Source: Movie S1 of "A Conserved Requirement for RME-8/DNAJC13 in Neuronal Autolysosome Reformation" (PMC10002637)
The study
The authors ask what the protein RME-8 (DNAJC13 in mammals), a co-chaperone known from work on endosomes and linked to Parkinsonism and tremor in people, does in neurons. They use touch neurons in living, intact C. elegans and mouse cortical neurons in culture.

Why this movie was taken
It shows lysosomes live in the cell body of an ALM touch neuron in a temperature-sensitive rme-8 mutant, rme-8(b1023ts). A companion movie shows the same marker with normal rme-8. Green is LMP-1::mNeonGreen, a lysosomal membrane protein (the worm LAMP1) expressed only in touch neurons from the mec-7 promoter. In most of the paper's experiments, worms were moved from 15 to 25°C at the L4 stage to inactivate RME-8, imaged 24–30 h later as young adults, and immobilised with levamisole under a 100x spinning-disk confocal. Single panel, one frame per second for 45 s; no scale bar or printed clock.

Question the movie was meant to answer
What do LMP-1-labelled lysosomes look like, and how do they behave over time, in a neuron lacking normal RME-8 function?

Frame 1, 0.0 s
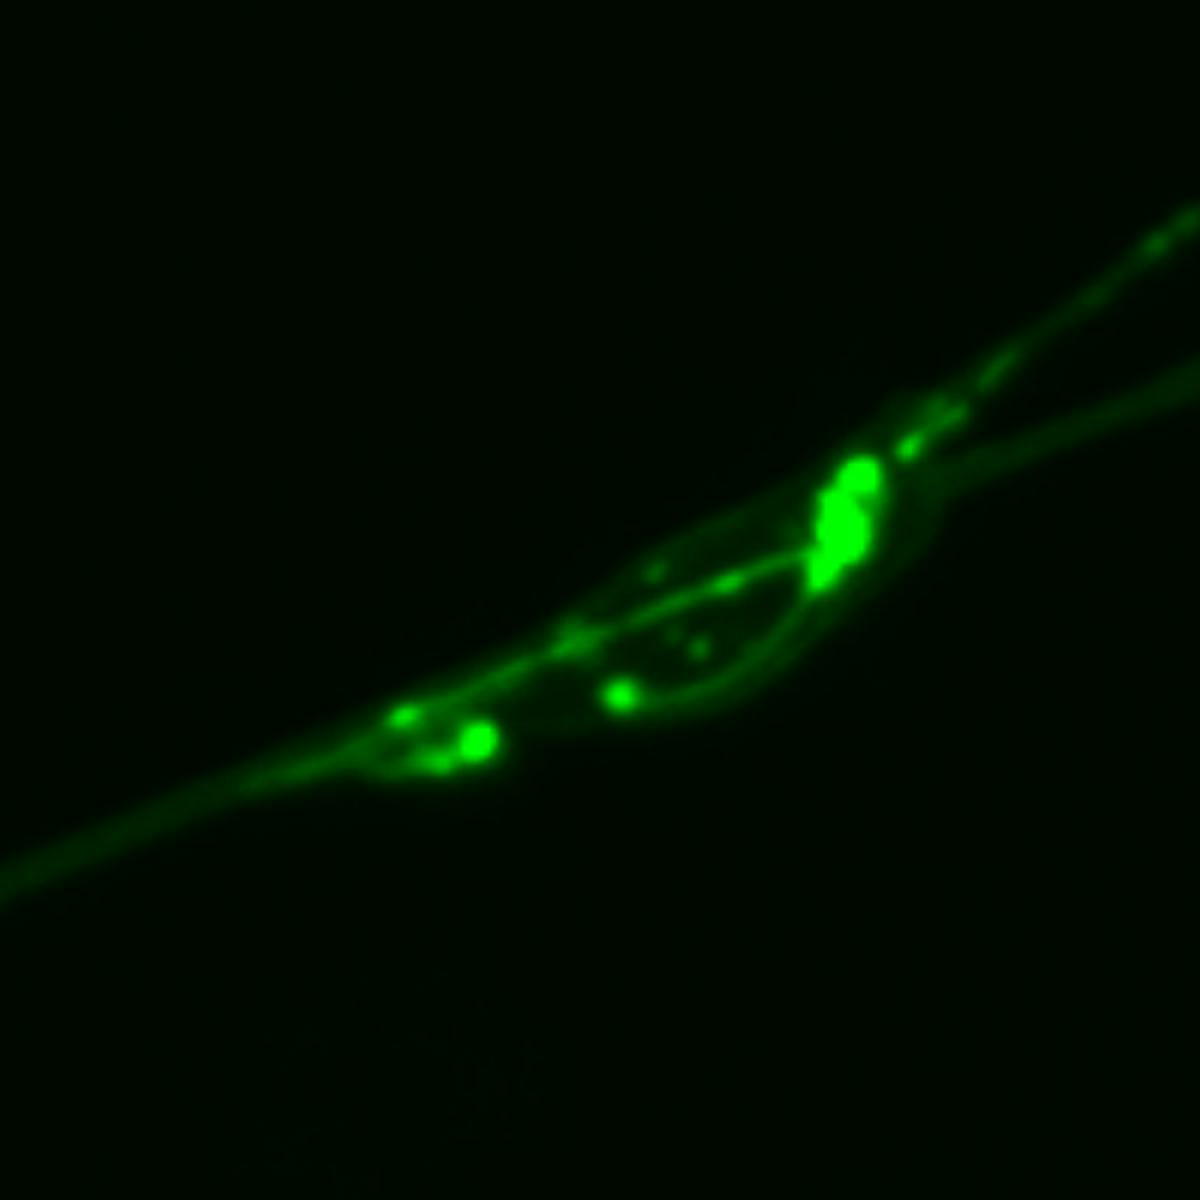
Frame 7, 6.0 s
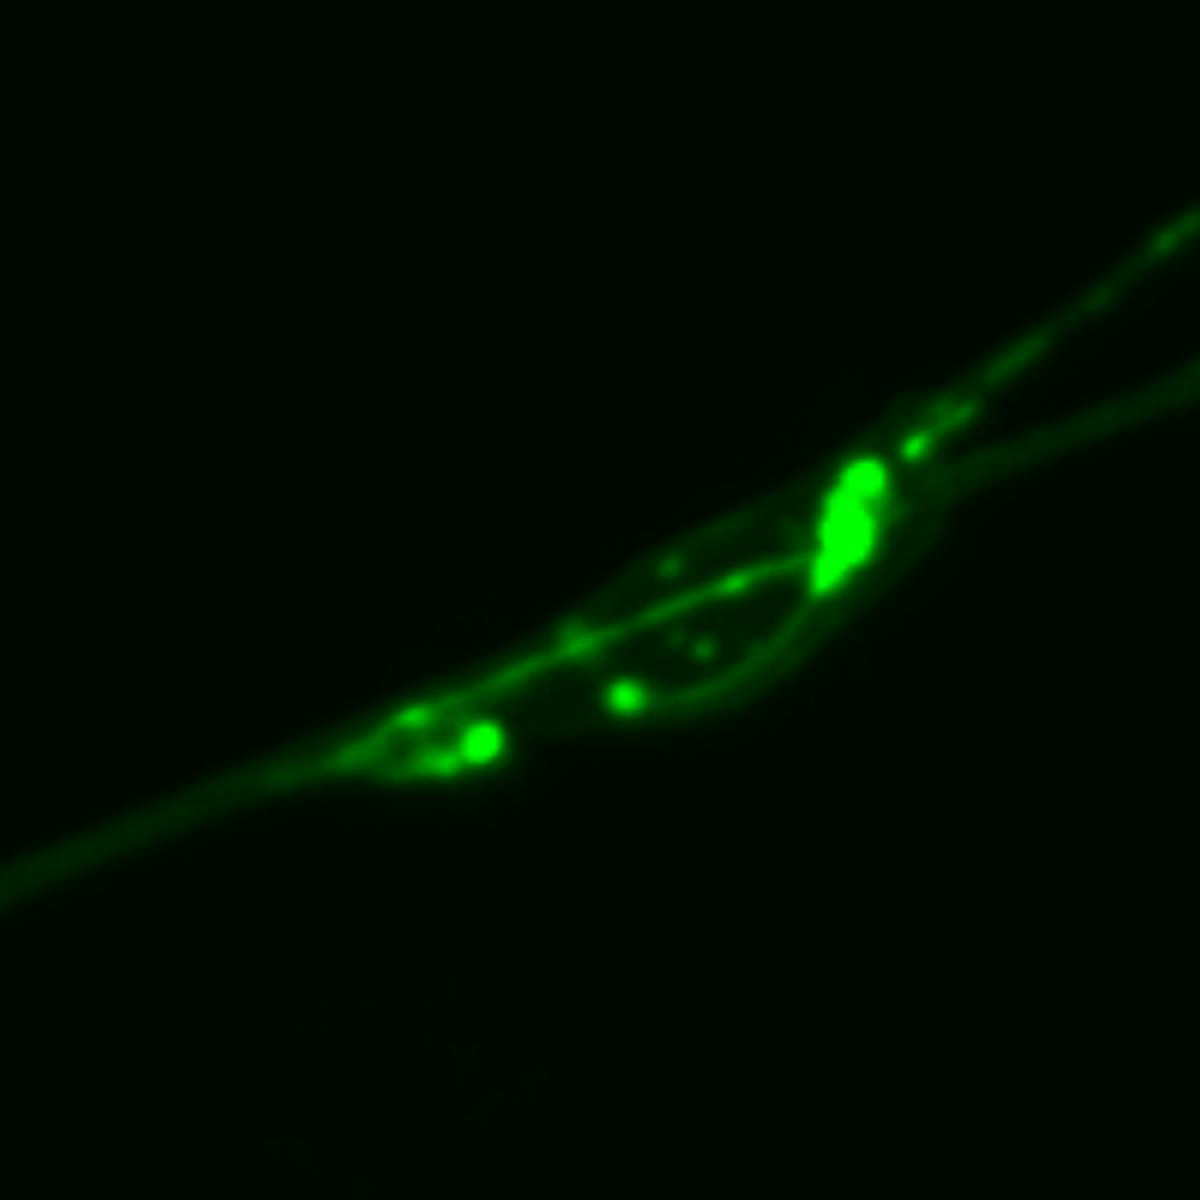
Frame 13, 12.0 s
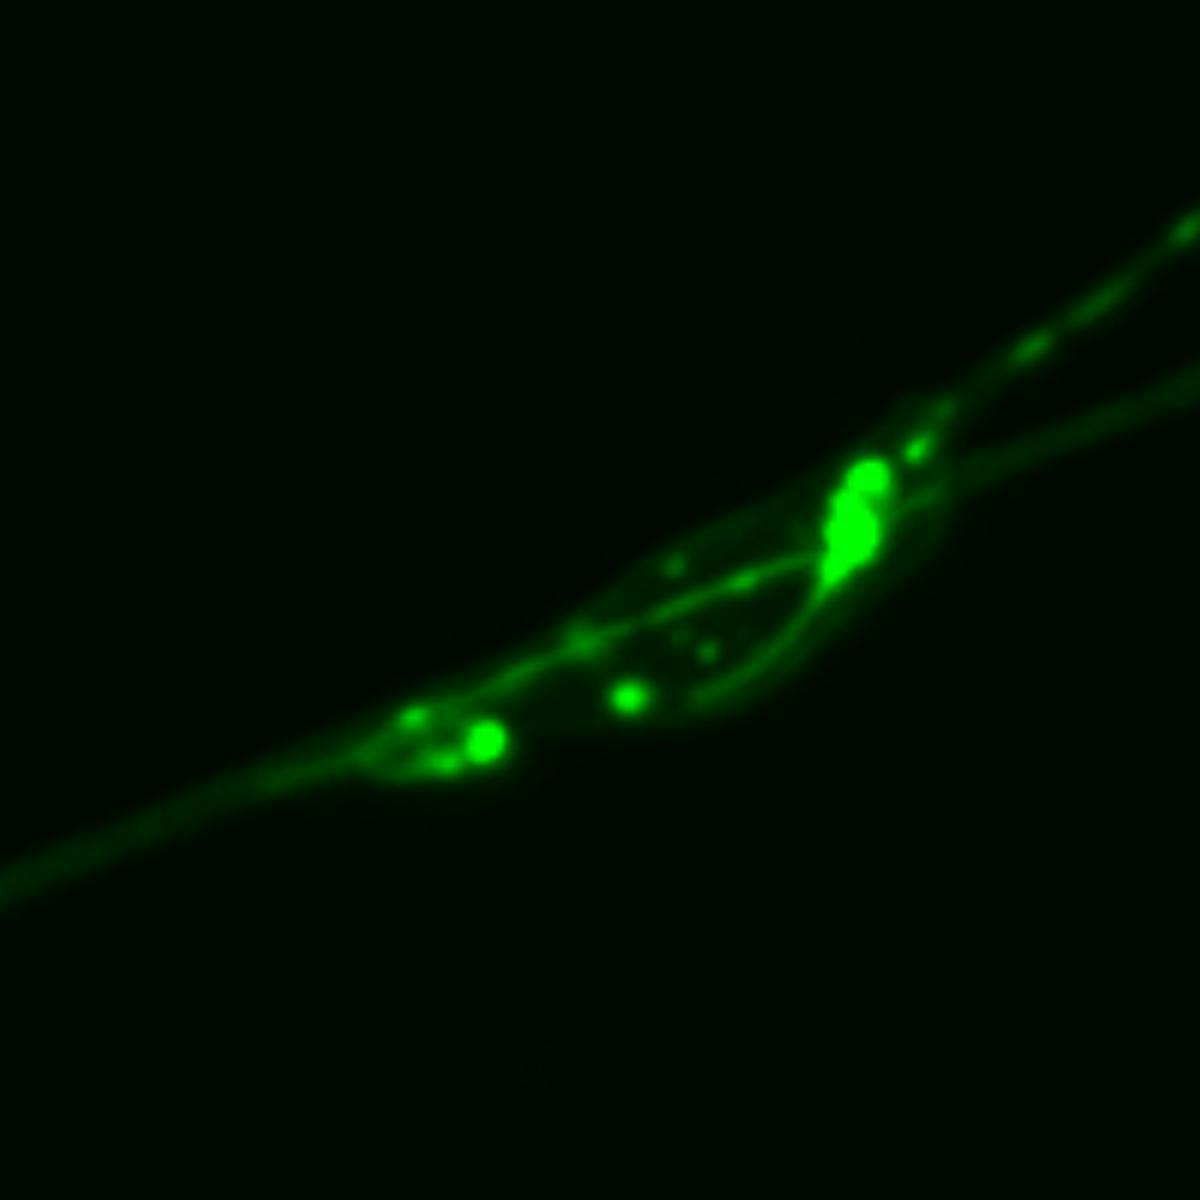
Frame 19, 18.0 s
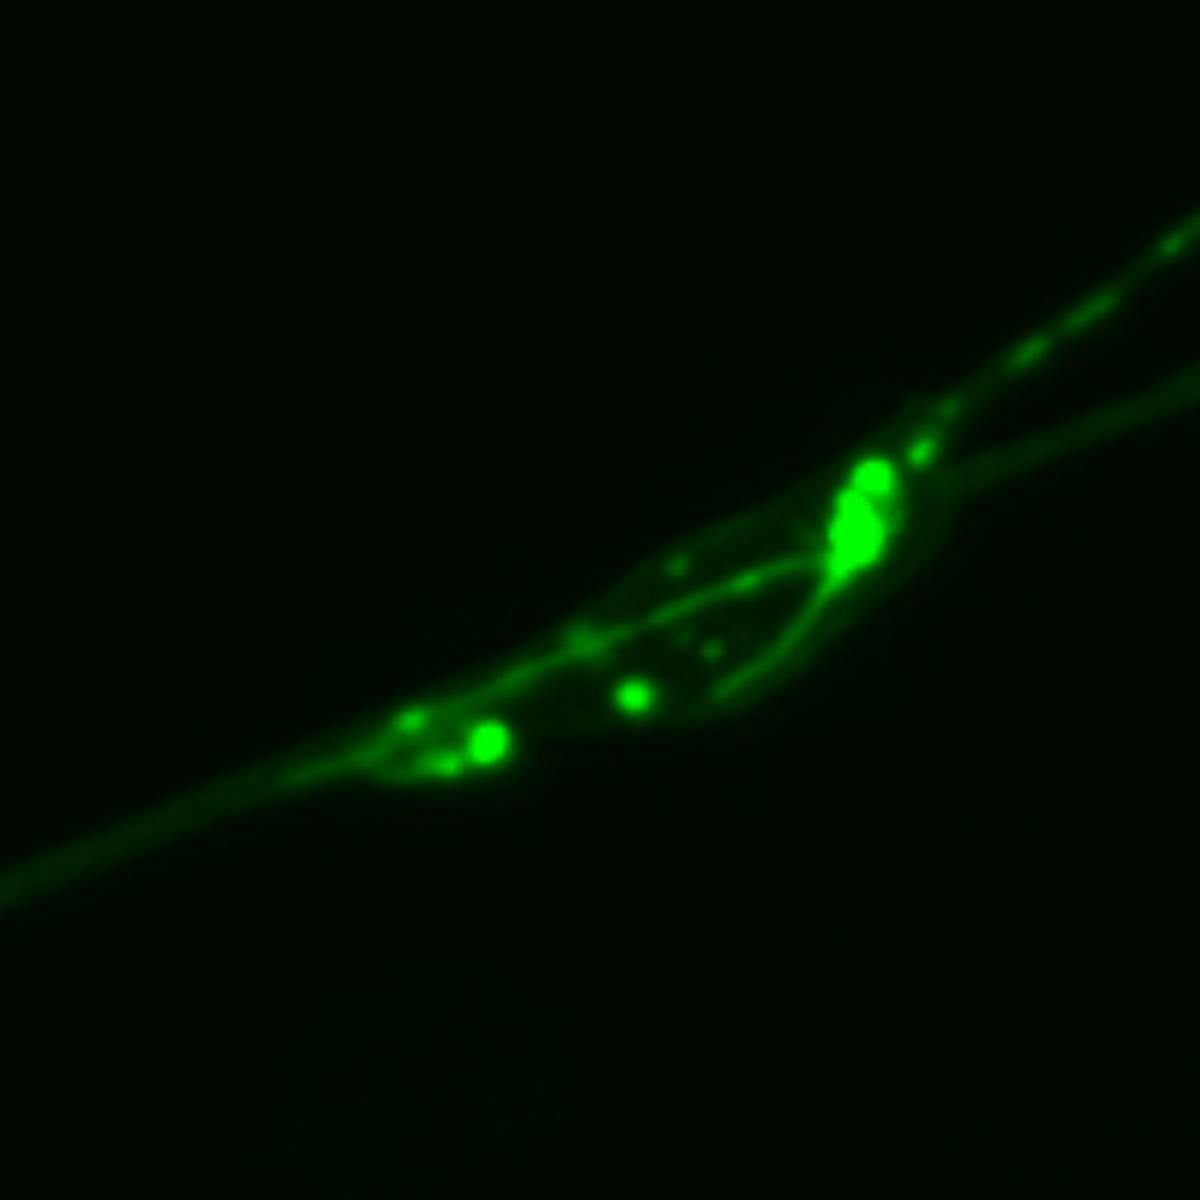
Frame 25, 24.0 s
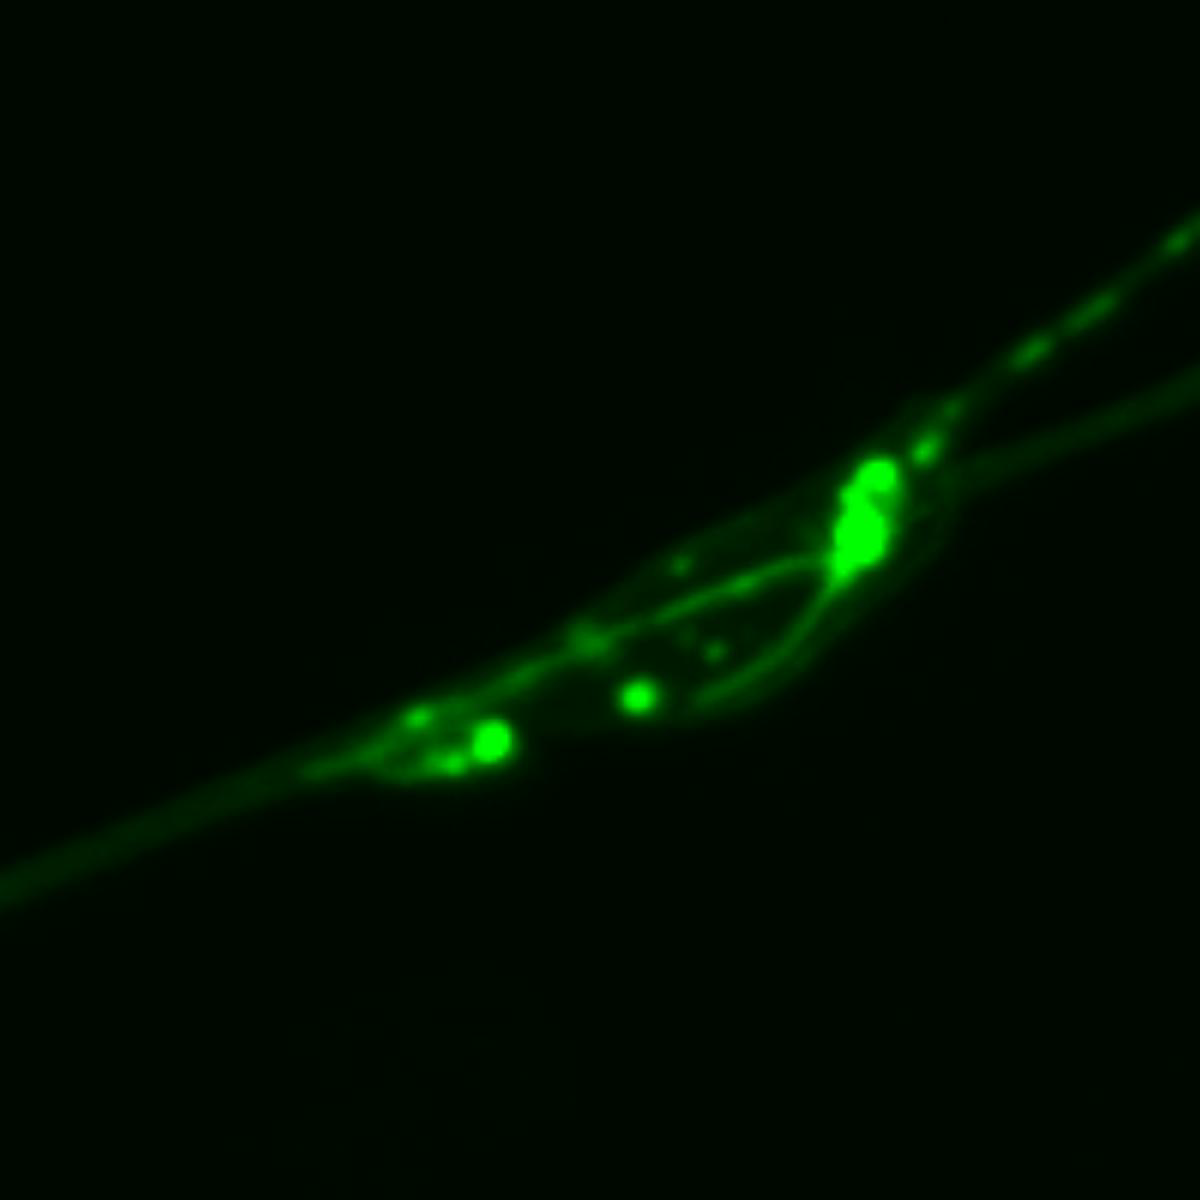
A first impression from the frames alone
Cell-length lysosomal tubules stay rooted in the mass for the whole recording. Frames: the soma-crossing tubule and the curved tubule are present from first to last frame. Each covers a large part of the soma, and both keep their base on the same end of the mass. No tubule visibly sheds a travelling fragment; the only candidate cut is at the bulb. Knowledge: regenerative lysosomal tubules are normally cut into new lysosomes, and RME-8 drives Hsc70 to take apart assemblies on endosomes. Inference: impaired RME-8 could leave the scission step, or the removal of a coat or scaffold, incomplete. Excess outgrowth would look the same. The earlier comparison with the companion movie found no long tubule crossing that soma, but it is one cell per genotype.

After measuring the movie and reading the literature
Mutant lysosome tubules stay rooted but keep moving
In one worm nerve cell lacking normal RME-8, two of three tubules on a large lysosome stayed rooted for all 45 seconds with no moving piece seen leaving them, as the authors' legend already says in essence, while the third came and went; why they persist was not tested by this movie.

What cannot be settled comes first. Incomplete scission needs rates of tubule birth and cutting in many cells. There is one worm cell per genotype and no confirmed cut in the control, so the cause is untested here.

Autolysosomes renew lysosomes by drawing out tubules and cutting them. In this rme-8(ts) cell, two of three tubules on one bright mass stayed rooted in all 46 frames: contrast along their first stretch never fell below 23 grey levels, while a real break reads about 1 to 4. None of the three released a visible travelling piece. The mass is clipped, so the joints inside it are hidden.

Three results go against fixed, cell-length tubules. The curved tubule touches a bulb until frame 7 and is parted from frame 8, the largest step of the recording. Its summed signal is conserved across the step while it shortens and brightens, as recoil would give, but rises by 18% later, which recoil does not explain. The bulb does not travel, so lost contact is as good as a cut. Drift and sharpness do not jump, though the left axon dims and other tubules change together, so slight tilt is not excluded. The soma-crossing tubule dims about halfway without a proved break. The third tubule extends, withdraws and is gone by frame 18.

In the one worm control, a body near the bottom of the soma makes processes that change from frame to frame and do not last. An automated length comparison failed to separate the genotypes. One mouse knockdown movie shows long oscillating tubules and its control shows puncta.

The scission reading rests on the paper's genetics: mutants in dynamin and in regulators of VPS-34 lipid kinase also have long tubules, and touch-neuron RME-8 restores length. Lysosomal clathrin overlap falls from about 87% to 27%, which fits poorly with a coat left in place on lysosomes. RME-8 sits mainly on endosomes, so its action may be indirect.

The finding is in the source. The Movie S1 legend says the tubules expand and contract without severing, and the text infers a severing defect. A tubule that persists and springs back was also described after VPS34 inhibition, in PMC4585463. What remains new is frame-level detail in one cell: a parting from a bulb and a fleeting third tubule. Somatic tubules were not quantified by the authors.

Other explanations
1. Excess outgrowth or stabilised tubules with normal cutting, about 0.25. For: third tubule shows active growth and withdrawal. Against: likeness to the dynamin mutant. Needed test, outgrowth rate in both genotypes, cannot be run here.
2. A membrane cut at the bulb, frames 7-8, about 0.25 as a reading of that event. For: largest step of 45; contrast summed along the tubule is conserved across it (5504 to 5666, +3%) while the shaft brightens about 1.3-fold, as shortening predicts. Against: no membrane continuity with the bulb is shown, the bulb does not travel, and summed contrast later rises to 6508 (+18%), which simple recoil does not predict. Lost contact is as good.
3. Focus or tilt, about 0.15 for that event. For: three tubules change at one step and the left axon dims. Against: sharpness, dots and bulb steady.
4. Ordinary variation between cells, about 0.15. For: the control soma also makes a process, whose rough length reading ranges from 16 to 112 px, bodies and neighbouring puncta included, and pixel scales are unknown; somatic tubules were never quantified. Against: it is not sustained, and axonal tubules differ in 15-25 animals per background.

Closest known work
PMC10002637 (source, opened): same movie, same observation, same scission reading. PMC4585463 (opened at passages), nearest independent paper: under VPS34 inhibition a LAMP1 tubule grows toward another LAMP1 compartment, persists and 'springs' back after about 300 s, read as disrupted scission; a control tubule buds off after about 30 s. Same: persistence, springing back beside another compartment, reading. Differs: cultured human cells, drug, longer recording. Left as new: only frame-level detail in one cell (parting from the bulb, a transient third tubule). Not opened, search openings only: PMC5412567 (endosomal tubule fission) and PMC4574298 (extending, retracting, dividing lysosomal tubules in fly muscle). PMC11062384, the published version, was unavailable.

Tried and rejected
Stage jolt at frames 7-8: rejected by shift; a sharpness jump is also absent, but local tilt is not fully excluded. Shed fragment in media-3: rejected for the one blob checked, frames 93-108, which comes in from outside. Automated ridge length across genotypes: failed, because outlines of the cell count as ridges and the control scored as high as the mutant. Control process length by threshold: rough, includes the body radius and neighbouring puncta, so used only for its lack of persistence. Automatic tip tracing in media-3: unreliable late, as signal fades. Fission rate: not measurable, no confirmed cut in the control.

